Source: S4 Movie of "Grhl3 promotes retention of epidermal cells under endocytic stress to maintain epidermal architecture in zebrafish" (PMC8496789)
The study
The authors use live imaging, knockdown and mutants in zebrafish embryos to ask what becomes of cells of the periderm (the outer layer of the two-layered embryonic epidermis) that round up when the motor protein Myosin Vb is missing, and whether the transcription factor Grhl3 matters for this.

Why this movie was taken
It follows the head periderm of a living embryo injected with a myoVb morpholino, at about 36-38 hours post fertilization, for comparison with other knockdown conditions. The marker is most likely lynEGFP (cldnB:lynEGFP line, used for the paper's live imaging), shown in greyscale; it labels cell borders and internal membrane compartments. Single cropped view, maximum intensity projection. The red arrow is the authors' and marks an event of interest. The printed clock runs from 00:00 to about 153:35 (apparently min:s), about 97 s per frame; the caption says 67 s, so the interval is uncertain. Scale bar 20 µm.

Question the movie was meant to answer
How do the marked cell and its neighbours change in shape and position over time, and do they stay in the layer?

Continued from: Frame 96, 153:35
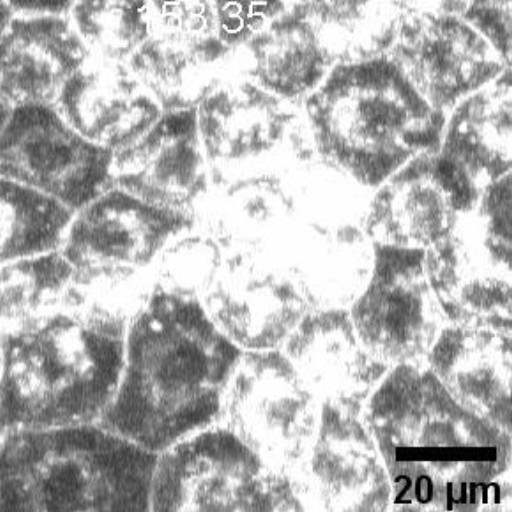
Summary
The periderm is a sealed sheet whose cells balance membrane delivery against internalisation. Other work indicates that Myosin Vb loss disturbs this balance, so vesicles accumulate and some cells round up [PMC4169241]. Here broad flat cells already surround a cluster of compact, lynEGFP-rich cells at 00:00. A broad neighbour completes division by 12:56, and its cluster-side daughter then becomes more angular. The arrowed cell condenses into a nearly smooth sphere by 45:16, then turns irregular and spreads over the neighbour beyond it by 63:03. Between 64:40 and 66:17 its mass abruptly leaves its place, and the last strip beside the arrow fades by about 68-69 minutes, most likely through extrusion, although a bright remnant stays over that neighbour. The surrounding sheet contracts by about 11% in area between 64:40 and 72:45. Three rounded neighbours then bound the site, leaving a small membrane-poor patch that never opens into a lasting hole. The other vesicle-filled cells stay in the layer to 153:35, and lynEGFP also collects in growing patches at two flat-cell vertices. Much later movement is embryo twitching or tilt. Times follow the printed clock; at the caption's interval, durations would be about 30% shorter.

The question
The movie answers the question partly. The marked cell rounds up, loses its spherical outline, shifts a few micrometres inward and then probably leaves the layer; 45:16, 63:03 and the 64:40-66:17 interval show this. Its neighbours and the wider sheet draw in and close the site by 72:45, and the closure holds at 79:13, 108:19 and 153:35. The other rounded cells persist, and flat cells keep most of their contacts. The exit itself is not visible: a projection cannot separate shedding outward from sinking inward or moving over a neighbour, and saturation hides the cell's final state. One cell in one embryo gives no extrusion rate and cannot test Grhl3's role.

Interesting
The arrowed cell lost its spherical shape about 10 minutes before its loss, and the sheet began to shorten along one axis at about the same time. The spreading could be a fluctuation in tension or adhesion, or already the start of displacement by contracting neighbours. Confidence is moderate for the order of events and low for the cause. Side views with myosin and E-cadherin reporters could test it.

A neighbour divided beside the arrowed cell about 50 minutes before the loss. Division could crowd the site or load its junctions, but one coincidence is weak evidence. In other work, cells still rounded up when proliferation was blocked [PMC4169241], so division is not needed for rounding; whether it affects extrusion is open. Comparing extrusion rates near and away from divisions, and after blocking mitosis, would test this.

Membrane signal builds up unevenly. Until about 120 minutes the cluster cells and two flat-cell vertices brighten while the darkest flat cytoplasm hardly changes; later everything brightens, probably in part for technical reasons. The vertex patches resemble the bursts of basolateral endocytosis described in myoVb morphants after 33 hpf [PMC4169241]. Confidence is moderate for the early local build-up and low for its cause. Unsaturated volumetric imaging with Caveolin, E-cadherin, Rab11 or Rab5 reporters could identify the compartments, with control-morpholino embryos revealing nonspecific brightening.

